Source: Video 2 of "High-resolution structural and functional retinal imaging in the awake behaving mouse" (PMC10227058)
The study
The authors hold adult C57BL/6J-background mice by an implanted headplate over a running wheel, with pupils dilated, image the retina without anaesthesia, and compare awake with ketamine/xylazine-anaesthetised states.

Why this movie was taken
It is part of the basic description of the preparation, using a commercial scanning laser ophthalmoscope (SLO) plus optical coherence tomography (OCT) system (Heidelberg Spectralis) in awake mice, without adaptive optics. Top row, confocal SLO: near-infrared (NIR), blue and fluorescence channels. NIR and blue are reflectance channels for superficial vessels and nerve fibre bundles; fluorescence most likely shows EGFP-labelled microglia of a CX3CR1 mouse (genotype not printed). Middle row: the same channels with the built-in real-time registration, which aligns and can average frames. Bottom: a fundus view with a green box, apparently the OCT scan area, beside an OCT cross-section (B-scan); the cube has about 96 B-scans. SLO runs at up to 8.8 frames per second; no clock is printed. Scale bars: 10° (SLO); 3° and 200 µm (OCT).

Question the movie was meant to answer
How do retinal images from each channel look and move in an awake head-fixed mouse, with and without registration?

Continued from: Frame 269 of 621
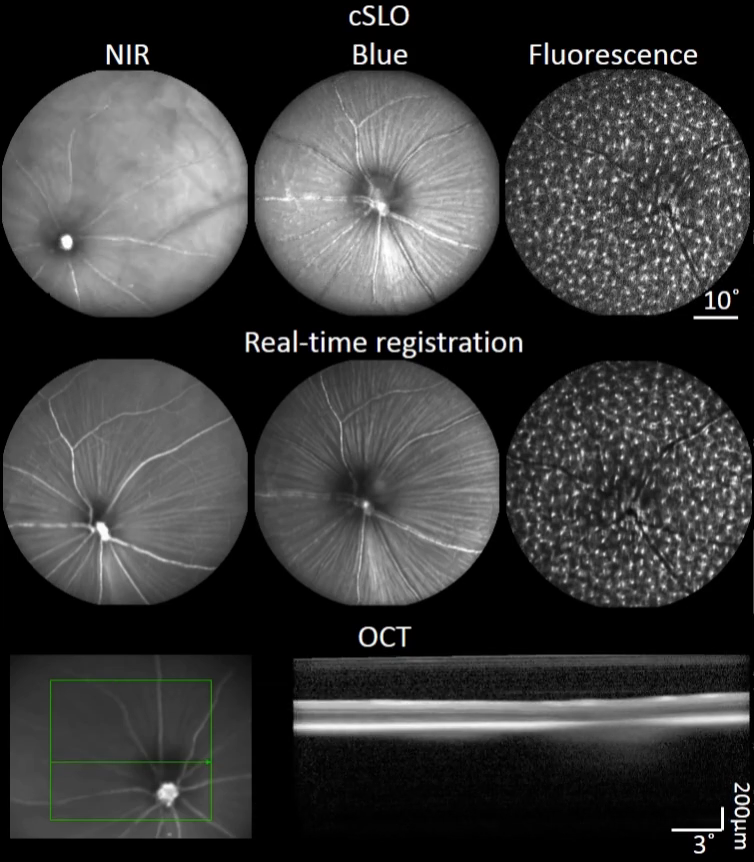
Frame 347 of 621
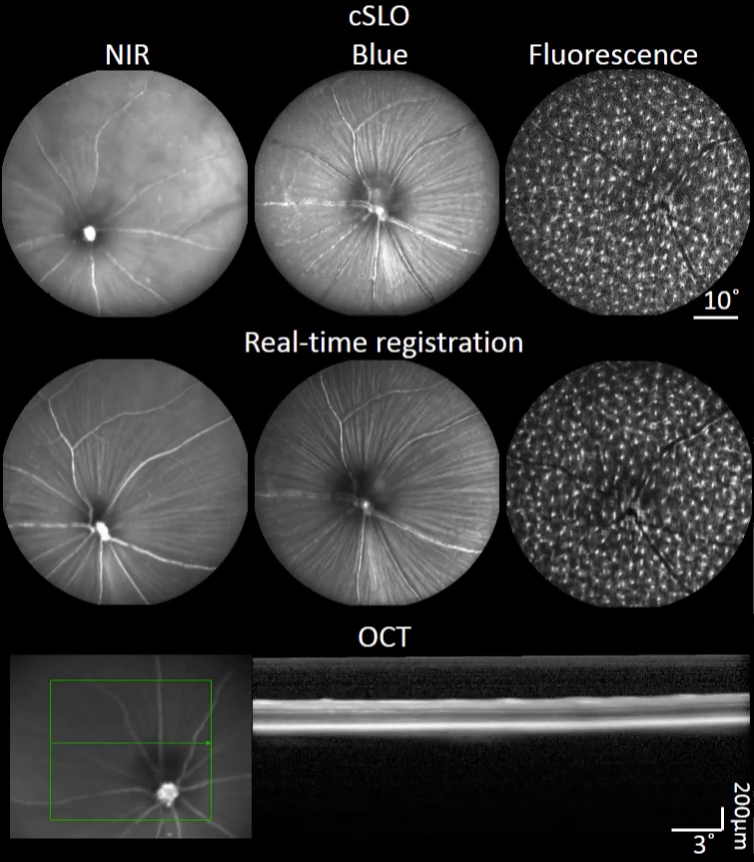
The eye settles back toward its earlier gaze after the rapid turn. In the unregistered NIR view, the optic disc drifts inward by about 5° over 2.7 s, fast at first and then ever more slowly, following a roughly exponential course with a time constant near 2 s. More upper vessels and axon striations enter view as the broad dark band slips out. A decelerating slide toward a stable position is what a leaky gaze-holding signal would produce, though slow body movement could contribute. The blue and fluorescence views hold their axon bundles and presumed microglia within about 1.5°, and the registered views show no change of arrangement.

The OCT scan reaches about 9° beyond the disc, where the outer band becomes continuous and the deep haze mostly fades, as expected of ordinary retina away from the nerve exit. The earlier weak stretch lined up with the dark patch beside the disc in the fundus view, suggesting a local optical or reflectivity difference there, perhaps a hyaloid remnant, rather than the nerve opening alone. The missing section edge returned, then briefly reappeared, supporting registration shifts. Small inner-surface bumps probably mark vessels and axon bundles.

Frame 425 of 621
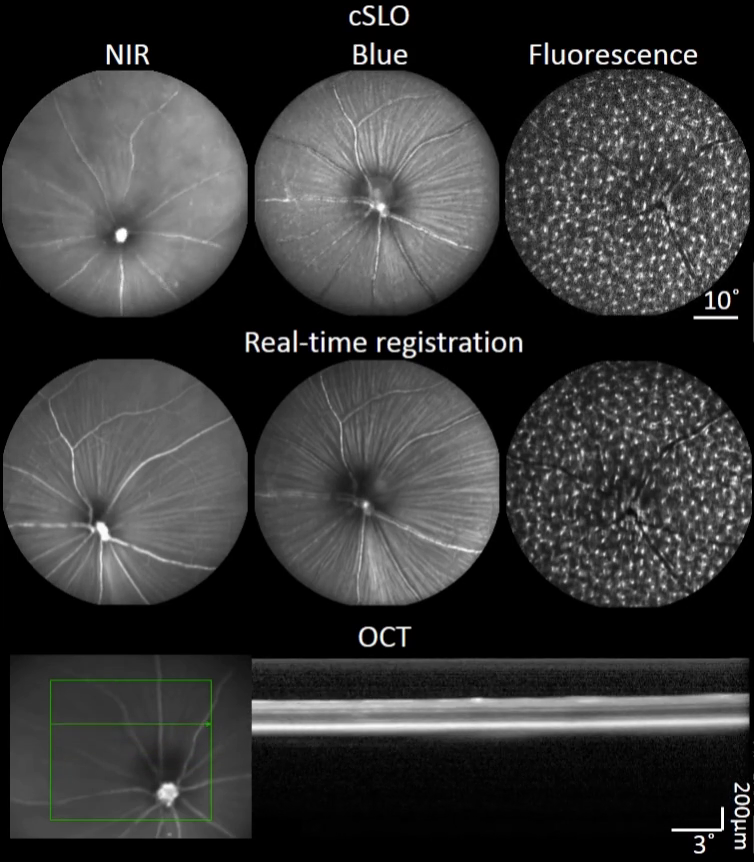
The awake eye creeps on, then makes an abrupt out-and-back turn that leaves its gaze about 4° farther along. In the unregistered NIR view the optic disc first drifts by about 1.5°. In one sweep, the upper retina stays put while the disc is drawn out into an oblique bar and the vessels below it bend into a curve. The displacement reaches nearly 7° sideways and 3° downward beside the disc, then shrinks to about 2° at the lowest retina. The globe therefore rotated out and most of the way back within about a tenth of a second. The next sweep shows straight vessels and a round disc, so no tissue was deformed. Light hardly falls, so lid closure over the pupil is unlikely; a saccade with a large overshoot or a brief twitch of the eye muscles remains possible. Slow drift then resumes, giving a total of about 7°.

The blue and fluorescence views stay nearly still, and the registered vessels and presumed microglia keep their pattern.

The OCT section reaches 12–13° past the disc. Ganglion cell axons have spread out here, so the inner surface is smoother; a few small bright bumps remain, roughly where the scan line crosses retinal vessels. The outer band stays continuous.

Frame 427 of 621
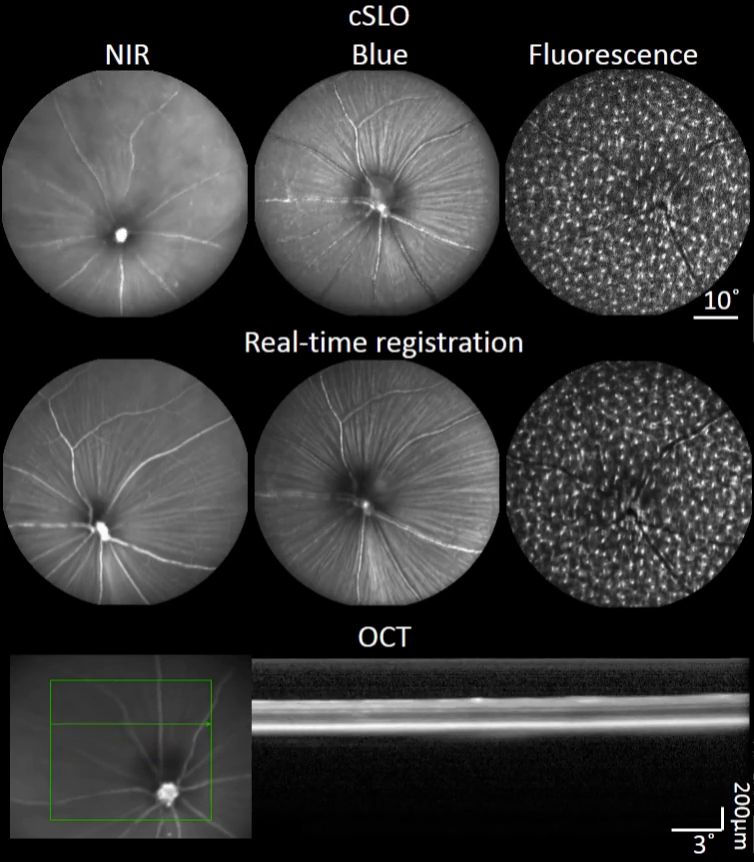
The presumed microglia stay in place over these two frames. In the unregistered fluorescence view, individual bodies and the dark vessels near the disc can be matched between frames, while their fine outlines and the background grain fluctuate. That flicker is probably photon noise in a weak signal, perhaps with slight eye jitter, rather than process movement, which in other work takes seconds to minutes. The registered mosaic looks cleaner, probably through averaging, and is unchanged.

The blue view has also been renewed, and its axon bundles and vessels shift by only about 0.2°, so the eye held still between those two sweeps. The NIR view and the OCT section repeat the same image, so they add no evidence about gaze or tissue here, and the interval is too brief to show that the eye has settled.

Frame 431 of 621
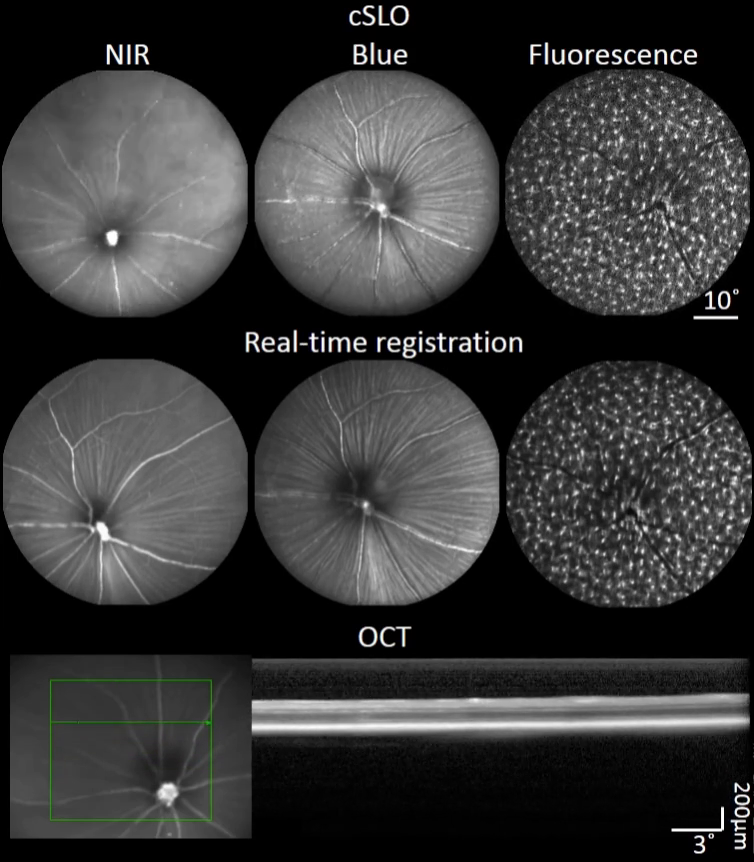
The eye makes another brief, blink-like movement and ends with its gaze slightly changed. In the unregistered NIR view, light is lost over the upper retina while the disc and the retina below it stay dimly visible. If the sweep runs from top to bottom, the lids probably began to reopen within that single sweep. Meanwhile the disc moves obliquely by about 5–6°, then comes back by roughly 4° as full light returns, leaving a net shift near 2°. The vessel below the disc bends in the dim image and is straight again afterward, suggesting that the globe was still turning back. This out-and-back rotation with darkness resembles the earlier event and strengthens its blink reading. In other mammals, blinks combine lid closure with globe retraction and rotation, but retraction cannot be seen here.

The blue, fluorescence and registered views keep their vessels and presumed microglia unchanged. The OCT section advances about one B-scan; its small bump fades and shifts slightly, as expected of a vessel crossing obliquely.

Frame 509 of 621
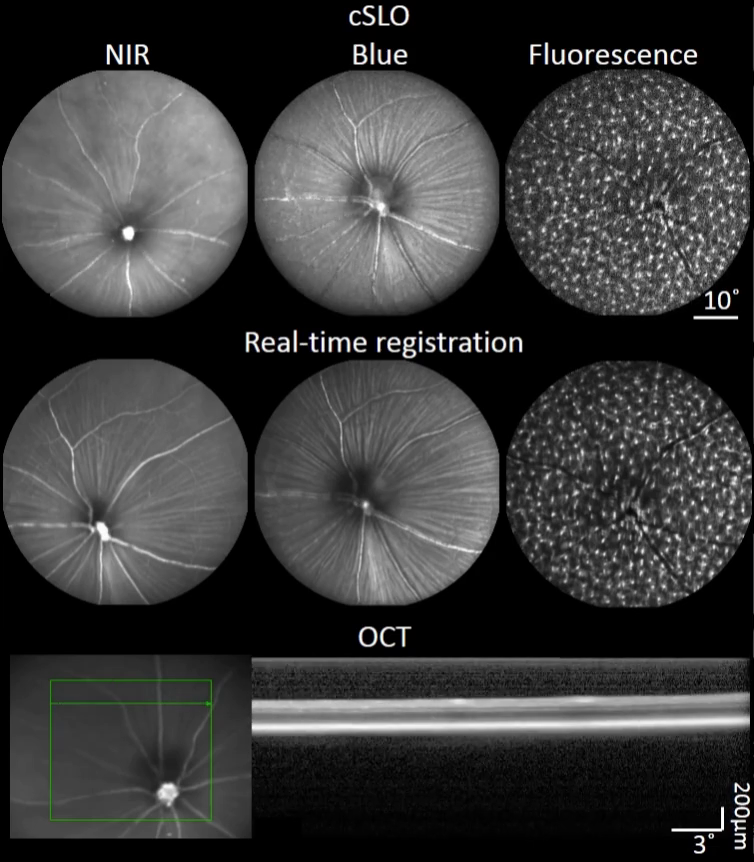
The awake eye recovers from the blink-like event and settles into steady gaze. In the unregistered NIR view, the optic disc and its vessels shift together by about 4°. More than half of this comes early; the globe then creeps and is nearly still for the last third. A quick return followed by slow settling fits a small corrective movement plus residual drift, though a change in posture could contribute. Vessels above the disc also become clearer, perhaps because the tear film or the alignment of the pupil improved. The other SLO views keep their vessels and presumed microglia in place.

The OCT section moves about 3.5° farther out, to 16–17° past the disc. Two small inner-surface bumps line up with two vessels crossing the scan line, and one shifts sideways as its vessel slants away, which strengthens their vascular reading. The surrounding layers stay smooth and continuous. One section edge is briefly missing and then returns, again consistent with registration offset during an eye movement.

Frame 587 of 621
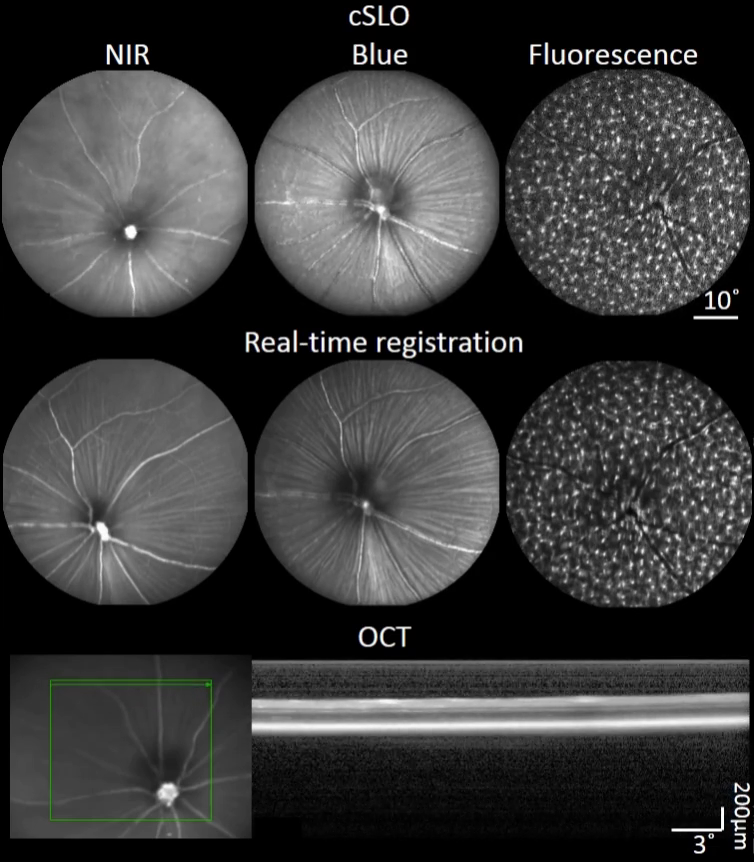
The awake eye now holds steady gaze. In the unregistered NIR view the optic disc and its vessels wander by only about half a degree, with no blink-like darkening or saccade-like step visible, which supports the earlier reading that the globe was settling. Axon bundles, vessels and presumed microglia keep their places in the other SLO views, raw or registered.

The OCT scan moves about 3.5° farther out, to nearly 20° past the disc and almost at the end of its box. One inner-surface bump slides steadily sideways by roughly 4°, following a retinal vessel that slants outward across the scan line. The other shifts much less and lies on a vessel running almost straight away from the disc. Each bump tracks its own vessel's course, so the vascular reading is now strong. The surrounding layers stay smooth and continuous, as expected of intact retina here. The section's upper border shifts and tilts briefly while the layers stay aligned, probably registration compensating for small axial movement of the eye or body.

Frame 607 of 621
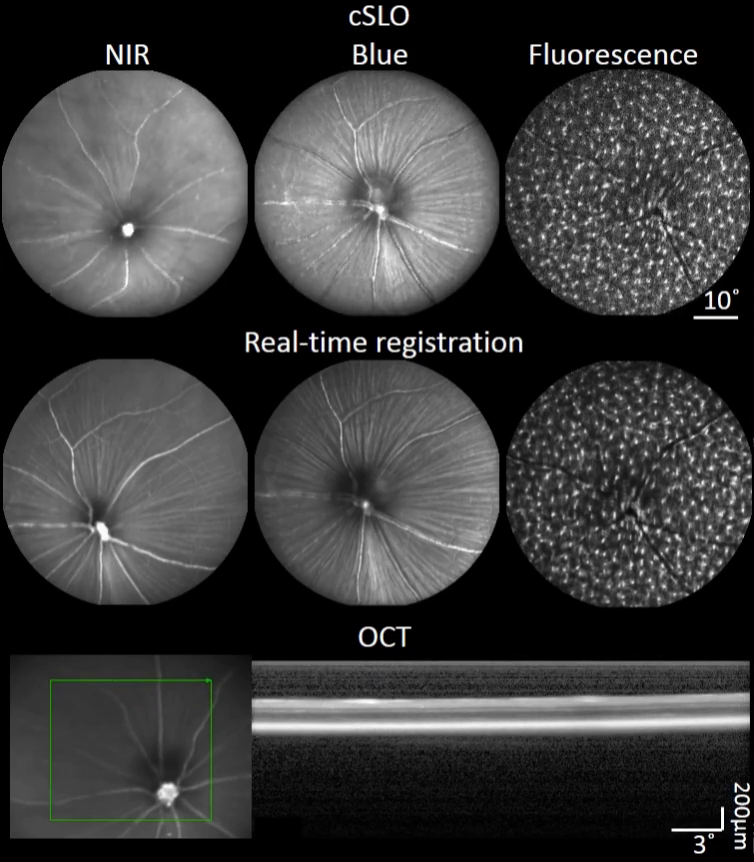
The awake eye holds its gaze for most of this interval, then begins another rapid turn, so the preceding steadiness was only a pause. In the unregistered NIR view, the optic disc and upper vessels stay within about half a degree of their positions, while vessels farther below the disc bend together to one side, reaching roughly 9° of displacement. If each sweep runs from top to bottom, the globe started turning after the disc was sampled. A saccade is likely because light persists, although a sudden body movement cannot be excluded and the landing position is not yet visible.

The presumed microglia in the raw fluorescence view shift together by about 1.5° near the end, a small eye movement in that recording, and keep their mosaic. The blue and registered views show no comparable bend, consistent with separate recordings.

The OCT scan reaches the far edge of its box, nearly 21° past the disc. The two vascular bumps persist over smooth, continuous layers, with no sign here of the weakened outer band seen near the disc.

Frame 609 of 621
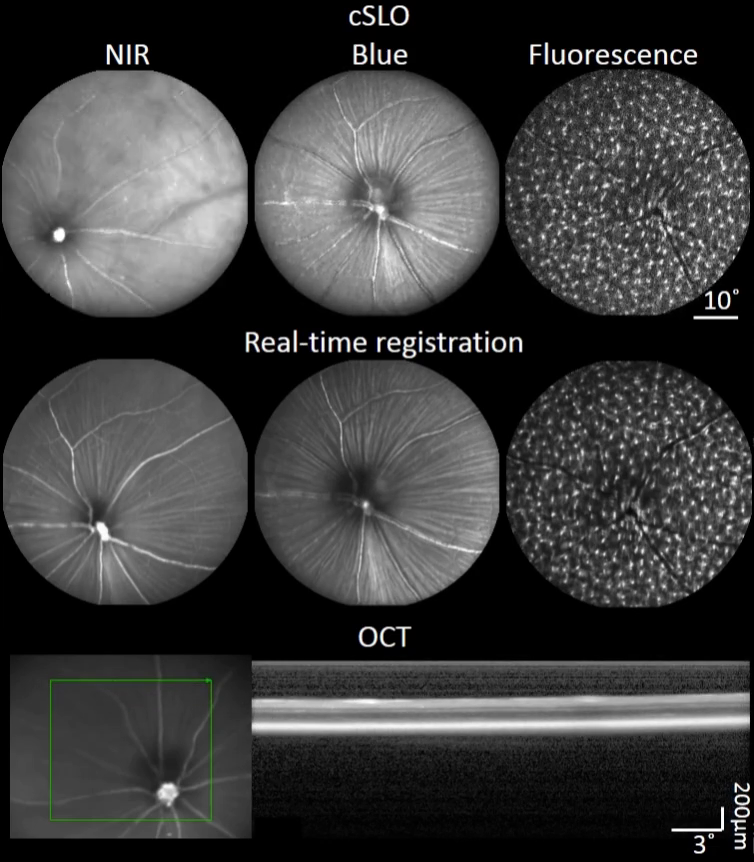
The eye carries through the turn that had just begun and appears at a new gaze, which makes a saccade the best reading. In the unregistered NIR view, the optic disc jumps about 16° between consecutive sweeps, almost purely horizontally. The bent vessels below it had shown only about half that displacement, so the earlier sweep caught the globe mid-rotation. Those vessels are straight again, confirming that the bend came from scanning a moving eye and not from retinal deformation. A large turn within about a tenth of a second, with no loss of light, fits a burst of eye-muscle activity. In other work, head-restrained mice make horizontal saccades of this order together with attempted head turns [PMC7284311], so an accompanying effort of the body is possible. Only one sweep has been recorded at the new gaze, so whether the globe has stopped is not yet known.

The mottled background and broad dark band return as this more eccentric retina enters view. Their reappearance with gaze supports a fixed structure at the back of the eye, probably a choroidal vessel. The blue, fluorescence and OCT images are not renewed over these frames, so they cannot show whether they share the jump.

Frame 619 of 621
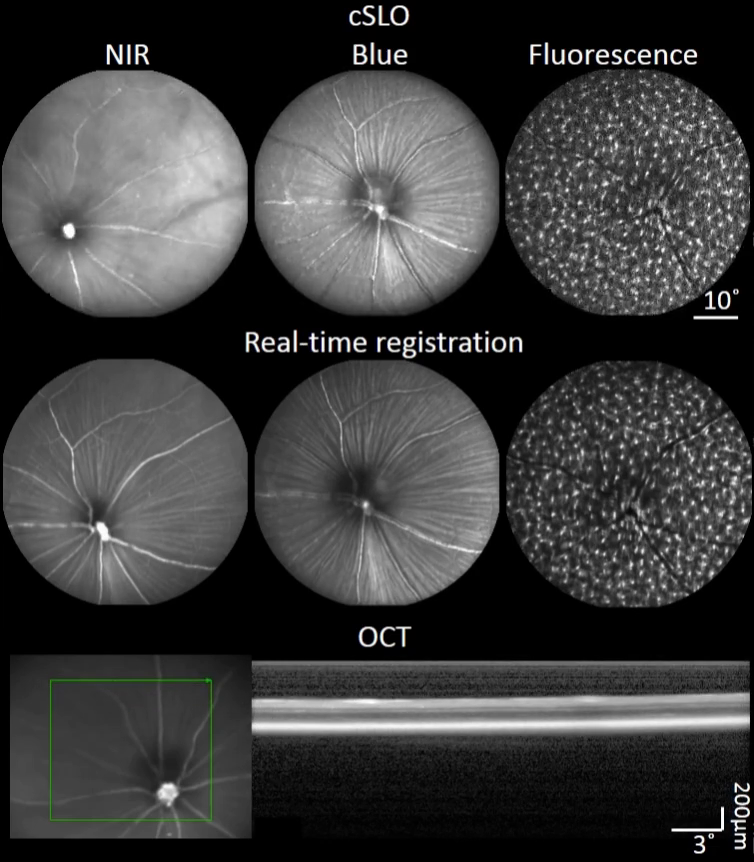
The eye slides back slightly after its saccade and is nearly still at the end. In the unregistered NIR view, the optic disc returns inward by about 2° with a slight vertical shift of around 1°. Most of this comes in the first sweep after landing, and smaller steps follow over about a third of a second. A saccade that overshoots, then relaxes as the muscle forces and orbital tissues re-equilibrate, would produce this pattern, and the partial return after the earlier large saccade looked alike; gaze-holding drift could add to it.

The retina far above the disc moves about 6°, the disc about 2° and the retina below it about 2°, falling smoothly from top to bottom. The earlier sweep therefore probably sampled the upper retina near the peak of the overshoot and the lower retina later in the return, so the globe came back by about 4° within that one sweep. Torsion may contribute, but the horizontal vessel barely tilts, so rotation alone does not fit.

The presumed microglia and the registered vessels keep their arrangement, and the OCT shows its last section throughout, so nothing here suggests a tissue change.

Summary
The living mouse retina keeps its structure while eye muscles keep re-aiming the globe. Ganglion cell axons and retinal vessels converge on the optic disc, and evenly spaced fluorescent cells, probably CX3CR1-EGFP microglia, tile the tissue. No clock is printed, but the same NIR recording appears with one in the paper's Supplementary Video 4: it starts near frame 29, after a frozen image, and runs at about 29 frames per second, or 20 s in all.

In unregistered NIR, slow drift and small shifts (to about 185) gave way to a blink-like event (199–209), then a probable saccade of about 17° that overshot and carried the disc about 25° from the field centre (241–245). Gaze returned by drift and steps (245–425), including an out-and-back turn within one sweep (389). A second blink-like event followed (427–431), then steadier fixation (509–587) and a 16° saccade with partial return (607–619). Vessels sheared only during fast turns and then straightened, so the globe rotated and the retina did not deform. The presumed microglia showed no rearrangement.

The OCT scan crossed the disc around 87–165, where axons and vessels formed a mound. It reached smoother, continuous layers by 347 and the end of its box by 607.

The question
The movie answers this partly. Unregistered NIR shows vessels and disc clearly in steady gaze, but they jump, shear or darken during eye events (199–207, 241, 389, 429, 607). Blue shows axon bundles best and has one mid-sweep step of about 8° (241–245). Unregistered fluorescence resolves individual cell bodies with noise and drifts by up to about 3°. Registered views are cleaner and fixed to within a few hundredths of a degree; they change only gradually, as a running average would, so they also hide brief events. OCT layers stay aligned, with brief missing edges (263–280, 329–339, 455–459). However, the channels are renewed at different rates and show different eye movements, so they are probably separate recordings, and stability cannot be credited to registration alone. There is also no anaesthetised comparison.

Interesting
1. After the large saccade and a corrective step, the eye returned along a roughly exponential path with a time constant near 2 s (269–387). This could reflect leaky gaze-holding; confidence is moderate, because posture could contribute. In other work, saccades of head-restrained mice accompany attempted head turns [PMC7284311]. Pupil tracking with synchronized wheel and head-force recording would test both.

2. Two brief darkenings came with oblique disc excursions of about 6° that partly reversed (199–209, 427–431); the first blocked light for roughly 0.15–0.2 s. Blinks may rotate or retract the globe together with lid closure; in humans the eye rotates and returns during a blink [PMC10466800]. A similar excursion without darkening (389) shows that rotation can occur alone. Confidence is fairly high for a blink and low for retraction. High-speed lid video, air-puff-evoked blinks and axial OCT tracking would test this.

3. Beside the disc, the outer band recovers partly at the nerve exit, then weakens a second time over deep haze, in line with a dark fundus patch (209–301, mostly gone by 347). A hyaloid remnant, tilted tissue or altered pigment epithelium could produce it. The tissue link is fairly convincing, the cause is not. Scans at different pupil entry positions, OCT of the vitreous, and histology of the same eye would separate these.

